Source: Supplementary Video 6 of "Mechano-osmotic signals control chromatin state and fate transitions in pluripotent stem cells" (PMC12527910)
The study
The authors culture human induced pluripotent stem (hiPS) cells, change their growth factors, squeeze them or expose them to osmotic shock, and examine nuclei, chromatin and gene expression.

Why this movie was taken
It is part of the tests of how the transcriptional regulator YAP responds to mechanical compression in two media. The hiPS cells carry a HaloTag knocked in at the YAP1 gene, so the grey signal reports endogenous YAP. Colonies are flattened under a coverslip in a confiner; the text cites this movie with compression to 5 µm height, but the caption gives no height. Left panel: pluripotency medium. Right panel: basal medium, which lacks the pluripotency-maintaining growth factors FGF2 and TGF-β1. Spinning-disc confocal live imaging; the printed clock runs from 0 to 28 min over 5 frames (the caption's 10 ms frame rate does not fit this). When compression began relative to the first frame is not stated. The printed scale bar reads 10 µm; the caption says 25 µm.

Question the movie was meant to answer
Where is YAP in the cells over time under compression, and does this differ between the two media?

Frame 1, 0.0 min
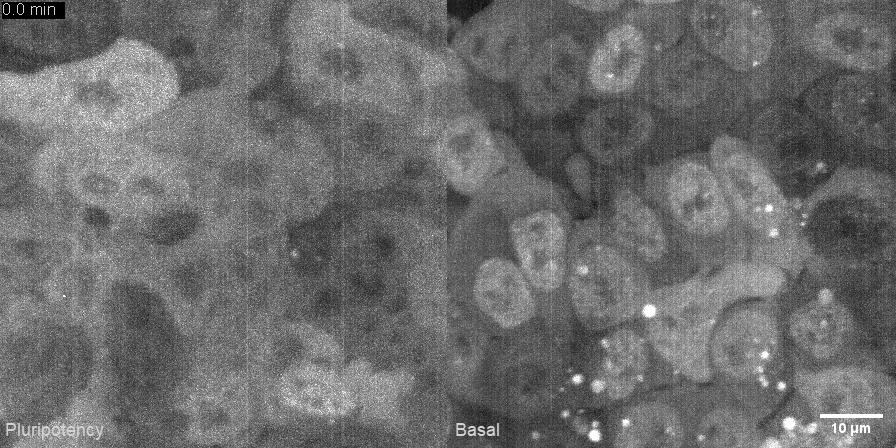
These human pluripotent stem cells grow as tightly joined epithelial colonies, and the HaloTag reports their own YAP, a co-activator that shuttles between cytoplasm and nucleus. In other cells, Hippo kinases phosphorylate YAP and favour its retention in the cytoplasm, whereas spreading, actomyosin tension or nuclear flattening favours its entry into the nucleus, where it works with TEAD factors on chromatin. The experiment asks whether squeezing the colony shifts this balance, and whether FGF2 and TGF-β1 signalling alters the response.

The two populations already differ. In pluripotency medium, most cells hold YAP at similar levels in nucleus and cytoplasm, so nuclear borders are hard to find and many nuclei are recognisable mainly by their YAP-poor nucleoli; the brightest cell is filled almost uniformly. There is an exception near the lower edge, where an oval with nucleolus-like holes, probably a nucleus, is already clearly YAP-rich. In basal medium, many nuclei hold more YAP than the surrounding cytoplasm, about 1.5 times its brightness in the clearest ones, and stand out as ovals with dark nucleoli, though others barely differ and one large nucleus-like area is YAP-poor. YAP level also varies between neighbours. The very bright dots among the basal cells are probably vesicles or debris carrying dye rather than a YAP pool.

Because the onset of compression is unknown, this difference could reflect medium, an early response to squeezing, or both; lower contrast in the pluripotency panel may also blur nuclear borders.

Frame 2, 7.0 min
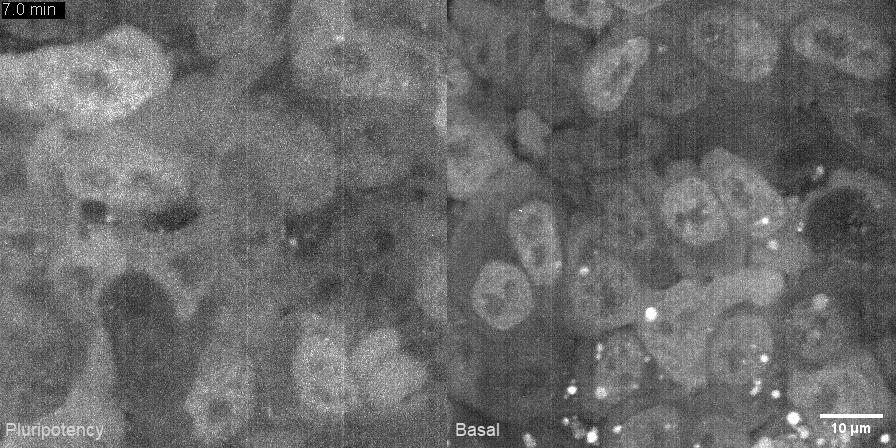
YAP keeps broadly the same partitioning in both media, although the cells shift and change outline. In basal medium, several nuclei followed from the first frame, including the adjacent pair near the colony's left side, still hold more YAP than their cytoplasm and keep dark nucleoli. Others have become fainter or lost their outline, more likely because moving cells carried them out of the focal plane than because all exported YAP; the field as a whole dims by only about 2%, too little for bleaching to hide them.

In pluripotency medium, the brightest cell remains almost evenly filled, its nuclear region only slightly brighter than the rest, so seven minutes has not produced obvious nuclear accumulation there. Near the lower edge, the oval that was already YAP-rich remains so, and a neighbouring oval with a nucleolus-like hole now stands out better from its surroundings. It may be a nucleus beginning to gain YAP, but a cell moving into focus would look the same.

The larger YAP-free pocket between pluripotent cells, probably an intercellular space or vacuole, has narrowed and sharpened, consistent with cells being pressed or rearranging. In fibroblasts YAP crosses the nuclear envelope fast enough to shift its balance within minutes (PMC6035388), so the largely stable pattern probably reflects maintained import-export balance.

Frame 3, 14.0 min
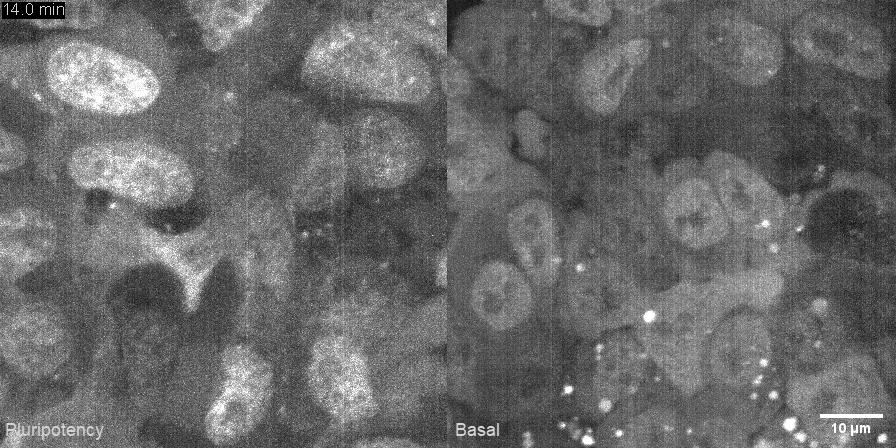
In pluripotency medium, YAP has now become concentrated in many nuclei. The brightest cell, almost evenly filled at 7 min, now shows a sharp YAP-rich nucleus: its cytoplasm has lost roughly a fifth to a third of its brightness while the nucleus has gained about a fifth. The nucleus beside the YAP-free pockets has changed the same way. Nucleoli were already visible in both cells, so the plane already crossed their nuclei; a focus shift alone is unlikely to explain the cytoplasmic loss, although the cells did rearrange strongly in this interval. Both nuclei near the lower edge have brightened too.

Seven minutes is probably too fast for new synthesis to explain this, and the field's average signal is unchanged, as redistribution would predict unless the display was normalised. Import probably now outpaces export, through faster import or slower export; in fibroblasts, nuclear YAP is set mainly by export rate (PMC6035388). Nuclear flattening could promote the shift, as in other cells, but Hippo inhibition or cytoskeletal signalling could also contribute.

The response is uneven. A wedge between YAP-poor areas has brightened by more than half without taking the shape of a nucleus, and it borders a dimmer, nucleolus-bearing area. It is probably cytoplasm in which YAP has become more concentrated or which has come into the plane, so this cell may be keeping YAP outside its nucleus.

In basal medium, the same nuclei keep a modest enrichment, at about 1.4 times cytoplasmic brightness in the adjacent pair, slightly less than before. No comparable gain appears, so the stable balance proposed earlier comes closest to fitting this condition.

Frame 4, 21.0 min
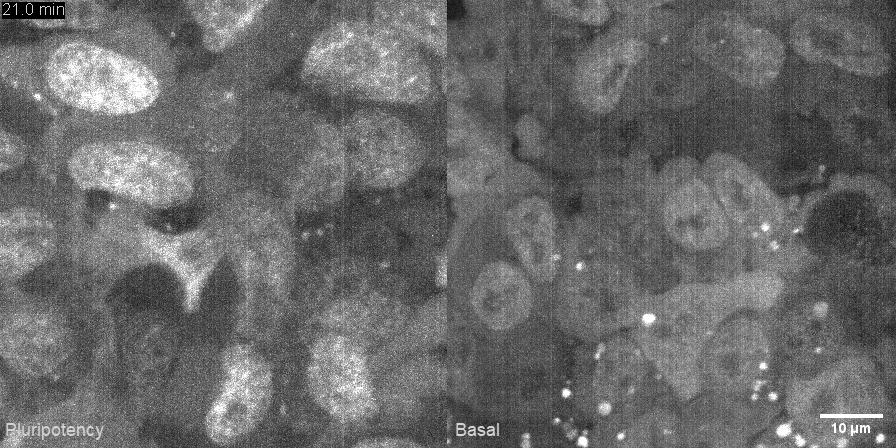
In pluripotency medium, YAP has settled at its new distribution. The nuclei that filled by 14 min remain YAP-rich, including the brightest cell and its neighbour beside the YAP-free pockets, with no measurable further gain in that neighbour. The shift was therefore concentrated between 7 and 14 min. YAP is probably still shuttling, with export again matching import at a higher nuclear level; exhaustion of the import-competent cytoplasmic pool is another possibility. The granular pattern of YAP inside these nuclei is the same as at 14 min, so it reflects stable nuclear structure or binding rather than random image noise. Nuclear outlines have barely changed, consistent with a cell shape held steady, though nuclear height cannot be seen here. The YAP-rich wedge persists, so the response remains uneven between cells.

In basal medium, the same nuclei, including the adjacent pair, keep their modest enrichment and dark nucleoli, but it is shrinking: the pair dims slightly while its cytoplasm does not, continuing a small decline seen since the first frame. Uniform bleaching would dim both, so slow net export or a slight change of plane fits better. The narrow cleft between cells near the colony's left side shifts a little, so cell contacts are still adjusting without any nuclear gain of YAP.

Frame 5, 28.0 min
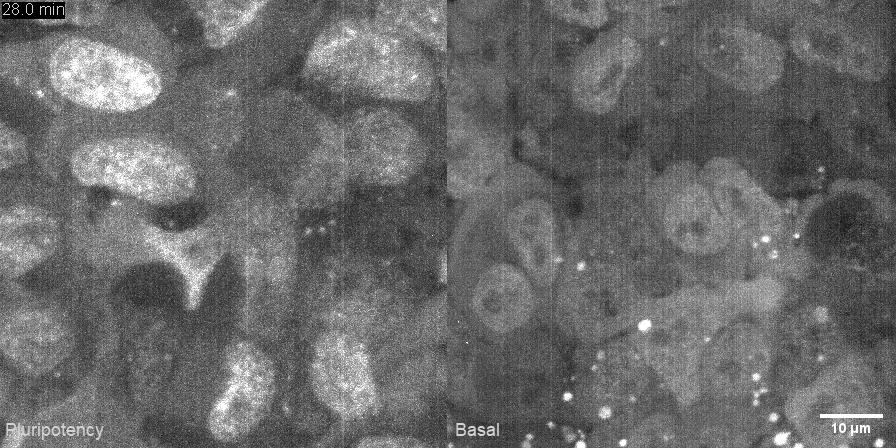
In pluripotency medium, the cells sustain their nuclear YAP rather than showing a brief pulse: the brightest nucleus and its neighbour beside the YAP-free pockets have stayed filled and sharply bordered since 14 min. Their cytoplasm is dim yet still brighter than those pockets, so some YAP probably remains outside. That favours a new import-export balance over the exhaustion of cytoplasmic YAP suggested earlier, unless the remainder is anchored there. The YAP-rich wedge persists, so some cells still do not follow.

In basal medium, YAP still does not accumulate in nuclei. The adjacent pair stands out a little less again, completing a gradual fall from about 1.5 to 1.3 times cytoplasmic brightness over the movie. Its cytoplasm has held steady and its edges and nucleoli remain distinct, so bleaching or blurring alone explains this poorly; slow export is possible, but a gradual change of plane could look similar.

Over 28 min, an obvious nuclear gain of YAP therefore appeared only in pluripotency medium, suggesting that FGF2 and TGF-β1 signalling makes YAP more responsive to squeezing. One field per medium, with no uncompressed control, cannot prove that.

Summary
YAP shuttles between cytoplasm and nucleus, and its distribution reflects import, export and retention. In other cells, Hippo phosphorylation favours cytoplasmic YAP, whereas tension or nuclear flattening favours nuclear YAP.

At 0 min, most cells in pluripotency medium hold similar YAP in both compartments, apart from a YAP-rich oval near the lower edge, while many basal cells already show modest nuclear enrichment. At 7 min, the brightest pluripotent cell is still almost evenly filled. By 14 min, YAP has concentrated in many pluripotent nuclei and the brightest cell's cytoplasm has dimmed by a fifth to a third, so redistribution probably explains the change better than new synthesis. A non-nuclear wedge also brightens, so not every cell responds alike. The pattern then holds through 28 min, which suggests a new import-export balance or nuclear retention rather than a brief pulse.

Basal cells show no comparable gain. In the best-followed pair, nuclear YAP slips gradually from about 1.5 to 1.3 times cytoplasmic brightness while the cytoplasm holds steady. Uniform bleaching fits this poorly; slow export or a changing focal plane remain possible.

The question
In pluripotency medium, YAP goes from mostly even (0 and 7 min) to clearly nuclear in many cells (14 min), and stays there (21 and 28 min). In basal medium, it begins modestly nuclear in many cells and never accumulates further; in some nuclei the enrichment slowly weakens. The fields therefore differ in both starting state and response.

The movie answers the question partly. The 7 and 14 min frames show the difference best, and the later frames show persistence. It cannot show that compression caused the shift, or that FGF2 and TGF-β1 permit it, because compression onset and height are unknown, there is one field per medium, and no uncompressed control is shown.

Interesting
First, pluripotent cells change shape and YAP distribution within the same 7–14 min interval, then barely move, whereas basal cells rearrange most between 0 and 7 min without gaining nuclear YAP. Compression may have taken hold at these different times, but refocusing could contribute (moderate confidence). Z-stacks every 30 s with a nuclear marker and logged plate height would time nuclear flattening against YAP entry.

Second, YAP-filled pluripotent nuclei look granular from 14 min, and the same grains recur in the next two frames and move with the nuclei, so random camera noise does not explain them (high confidence that the pattern is real, low confidence in its cause). YAP may be gathering at chromatin sites or in condensates, or being excluded from dense chromatin. High-resolution imaging with TEAD and DNA labels, plus a free HaloTag control, would separate these.

Third, one large, rounded YAP-poor compartment in the basal colony persists throughout, bordered by cytoplasm containing more YAP. It could be a nucleus excluding YAP, or a vacuole or lumen (its persistence is clear, its identity uncertain). DNA and membrane labels would identify it; if nuclear, blocking export with leptomycin B would test whether export keeps YAP out.

